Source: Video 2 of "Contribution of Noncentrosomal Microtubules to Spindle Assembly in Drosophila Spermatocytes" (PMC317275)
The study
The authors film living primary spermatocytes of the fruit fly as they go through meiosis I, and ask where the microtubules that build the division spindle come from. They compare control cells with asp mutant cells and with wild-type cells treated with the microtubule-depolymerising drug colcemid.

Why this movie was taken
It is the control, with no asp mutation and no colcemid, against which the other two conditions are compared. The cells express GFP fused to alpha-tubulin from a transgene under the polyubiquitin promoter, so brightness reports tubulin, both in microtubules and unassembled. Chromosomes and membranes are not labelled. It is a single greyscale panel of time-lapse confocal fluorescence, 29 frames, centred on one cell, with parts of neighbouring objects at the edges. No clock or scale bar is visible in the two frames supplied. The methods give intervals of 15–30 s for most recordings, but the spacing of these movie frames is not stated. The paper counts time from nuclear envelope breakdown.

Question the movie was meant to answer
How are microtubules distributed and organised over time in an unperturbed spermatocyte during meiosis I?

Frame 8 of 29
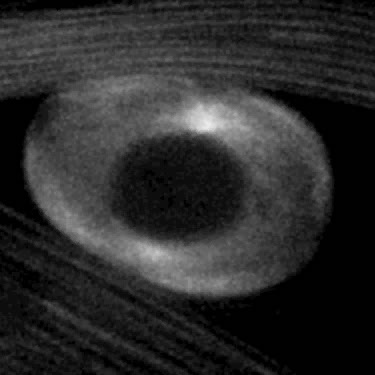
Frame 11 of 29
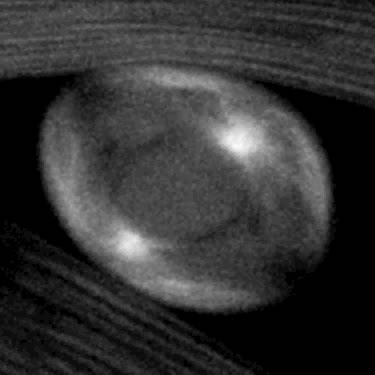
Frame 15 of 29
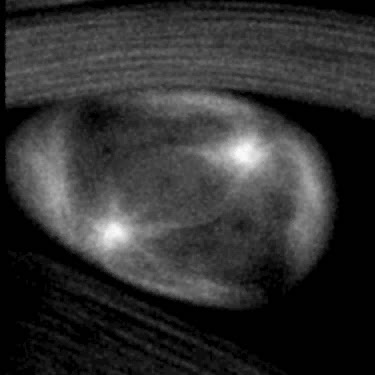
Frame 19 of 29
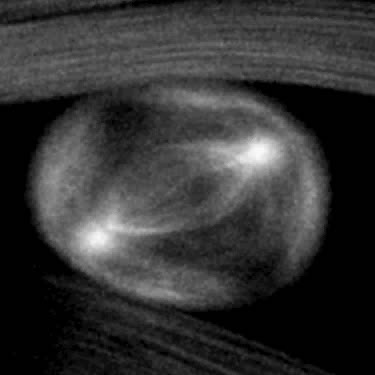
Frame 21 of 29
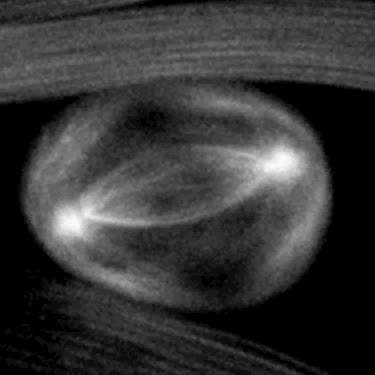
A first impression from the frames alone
The first long microtubule bundles form along tubulin-poor arcs at the old nuclear boundary. Seen: thin dark arcs flank the former nucleus around frames 11-13, on the sides and not visibly at the poles. From about frame 15 the longest bundles lie along the same boundaries, while the interior stays an even haze until about frames 18-19. Known: in fly spermatocytes membranes persist around the spindle region. Inference: remnant membranes may nucleate, capture or guide microtubules, so the spindle would be built from its rim inward. The arcs could also be gaps left by organelles, with bundles merely confined by them.

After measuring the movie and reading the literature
First spindle fibres skirt the old nucleus
In the two normal fly sperm-precursor cells that could be followed, the first long spindle fibres hug the edge of the former nucleus and first appear next to the two centrosome asters, so nothing here shows that they are born on the old nuclear membrane.

What decides the cause cannot be tested here: there is no membrane label, no plus-end marker and only one plane. What follows is what is seen in two control cells, one asp cell and one colcemid cell.

At meiosis I the fly spermatocyte nucleus becomes leaky without losing its envelope. The first reader saw tubulin-poor arcs on its flanks, then bundles along the same boundary, and proposed that old membrane nucleates or guides them.

The arcs are real in Video 2: in frames 10-11 tubulin drops from 66-73 inside to 48-53, then rises to 59-69 outside. They are absent at one aster and ambiguous at the other, and do not show as thin lines in the second control, Video 5. They may be layered membranes or mitochondria, which phase contrast shows around these nuclei.

Rim bundles precede interior ones in 2 of 2 controls. With equal windows, Video 2 rim contrast climbs from 3.7-5.2 before bundles to 8-10 in frames 17-18 while the interior stays at or below about 5; Video 5 repeats this in frames 4-7. The lead is short: interior streaks exist by frames 16-17. Bundles lie just inside the tubulin step rather than on the arc.

In both controls the bundles first show next to the asters. Video 2 fills the lower rim from 25-30% of the axis in frame 13 to its whole length by frames 19-20; Video 5 has both ends but not the middle in frame 4, then the whole rim in frame 5. Timing suits aster entry better than the later non-centrosomal wave. Against this, contrast falls back at 35-40% between frames 15 and 16, and the mid-rim outshines one end in Video 5 frame 5, so local contributions remain possible.

In the asp cell, where asters stay away, the first focus lies inside the section and rim lines follow. Colcemid is mixed. Neither shows that membrane alone lays down a rim first.

The paper places non-centrosomal nucleation near envelope remnants in ten of ten reconstructed asp/colcemid cells and offers it for normal cells as a hypothesis. Figures 2 and 6D show bright spindle edges without remark. The nearest later paper describes astral microtubules entering a membrane-outlined nuclear volume and bundling; a review places most spindle microtubules outside the envelope.

What remains is a modest ordering detail within a known architecture. Rim nucleation of the first bundles is not supported; guidance or confinement is plausible, simple barrel geometry is not excluded, and neither was tested.

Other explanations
1. Envelope remnants nucleate the first rim bundles (about 0.15). For: paper finds nucleation near the envelope in 10 of 10 asp/colcemid reconstructions; some membrane regrowth seen later; strong mid-rim signal in Video 5 frame 5. Against: aster-adjacent first appearance in 2 of 2 controls and early timing. In the asp cell the first focus lies about 20 px inside the nearest in-plane edge and rim lines follow later; it may still touch envelope out of plane.
2. Geometry only: a plane through a barrel of bundles gives two bright edges (about 0.2). For: any hollow barrel does this, and my ridge measure favours edges slightly. Against: bundles follow a step that exists before they do. That match does not prove guidance.
3. Bundles run outside the persistent envelope (sub-case of the best reading). A review places most metaphase microtubules outside it. Unresolved here.
4. Dark arcs are stacked membranes or mitochondria rather than the envelope. Likely, and compatible: Figures 1B-D and 4 show phase-dark layers round the nucleus, and the arcs widen into a zone.
5. Artefact or display scaling (under 0.03): no saturation in Video 2, repeated in a second cell.

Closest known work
Nearest: PMC4042853 (opened). Same cell type, tubulin-GFP: astral microtubules enter a former nuclear volume still partly outlined by membrane, then increase and bundle; UV regrowth comes partly from membranes, partly nucleoplasm and kinetochores. Left as new: only the rim-before-interior order (2 of 2 controls here) and the bundle position just inside the tubulin step (measured in 1 cell); not found in the passages retrieved.
PMC317275 (source, opened): membrane-proximal nucleation shown in asp/colcemid; hypothesis for controls.
PMC8870657 (review, opened): envelope opens near poles, most metaphase microtubules stay outside it, ER membranes and mitochondria surround the spindle; this largely predicts bundles along the boundary.
PMC5004606 (opened): lamin B persists on the spindle envelope and opens at poles; depletion affects the central spindle, a later stage.
PMC7328010 (opened): worm oocyte peripheral microtubule cage under the lamina, lost on lamin depletion; same rim-first idea without centrosomes.
PMC6713755 (opened): ER on astral microtubules and around the spindle; nothing on first bundles in passages read.
PMC314476 (opened): synopsis; nucleation on the inner side of envelope remnants.

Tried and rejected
Whole-cell ridge maps were noise-dominated before frame 13. Peak-minus-centre picked up aster glow. Ridge contrast with unequal windows favoured the rim and was redone with equal windows and a pre-bundle baseline; a small edge bias remains. Automatic asp focus finding landed on the aster; row and column profiles were used. Automatic edge finding failed in frame 12 on the lower side (72 px). The trough offset is limited by its search window. Polar dip depth is noise-biased; frame 9 (mostly 1-12, one 17) is a rough floor.

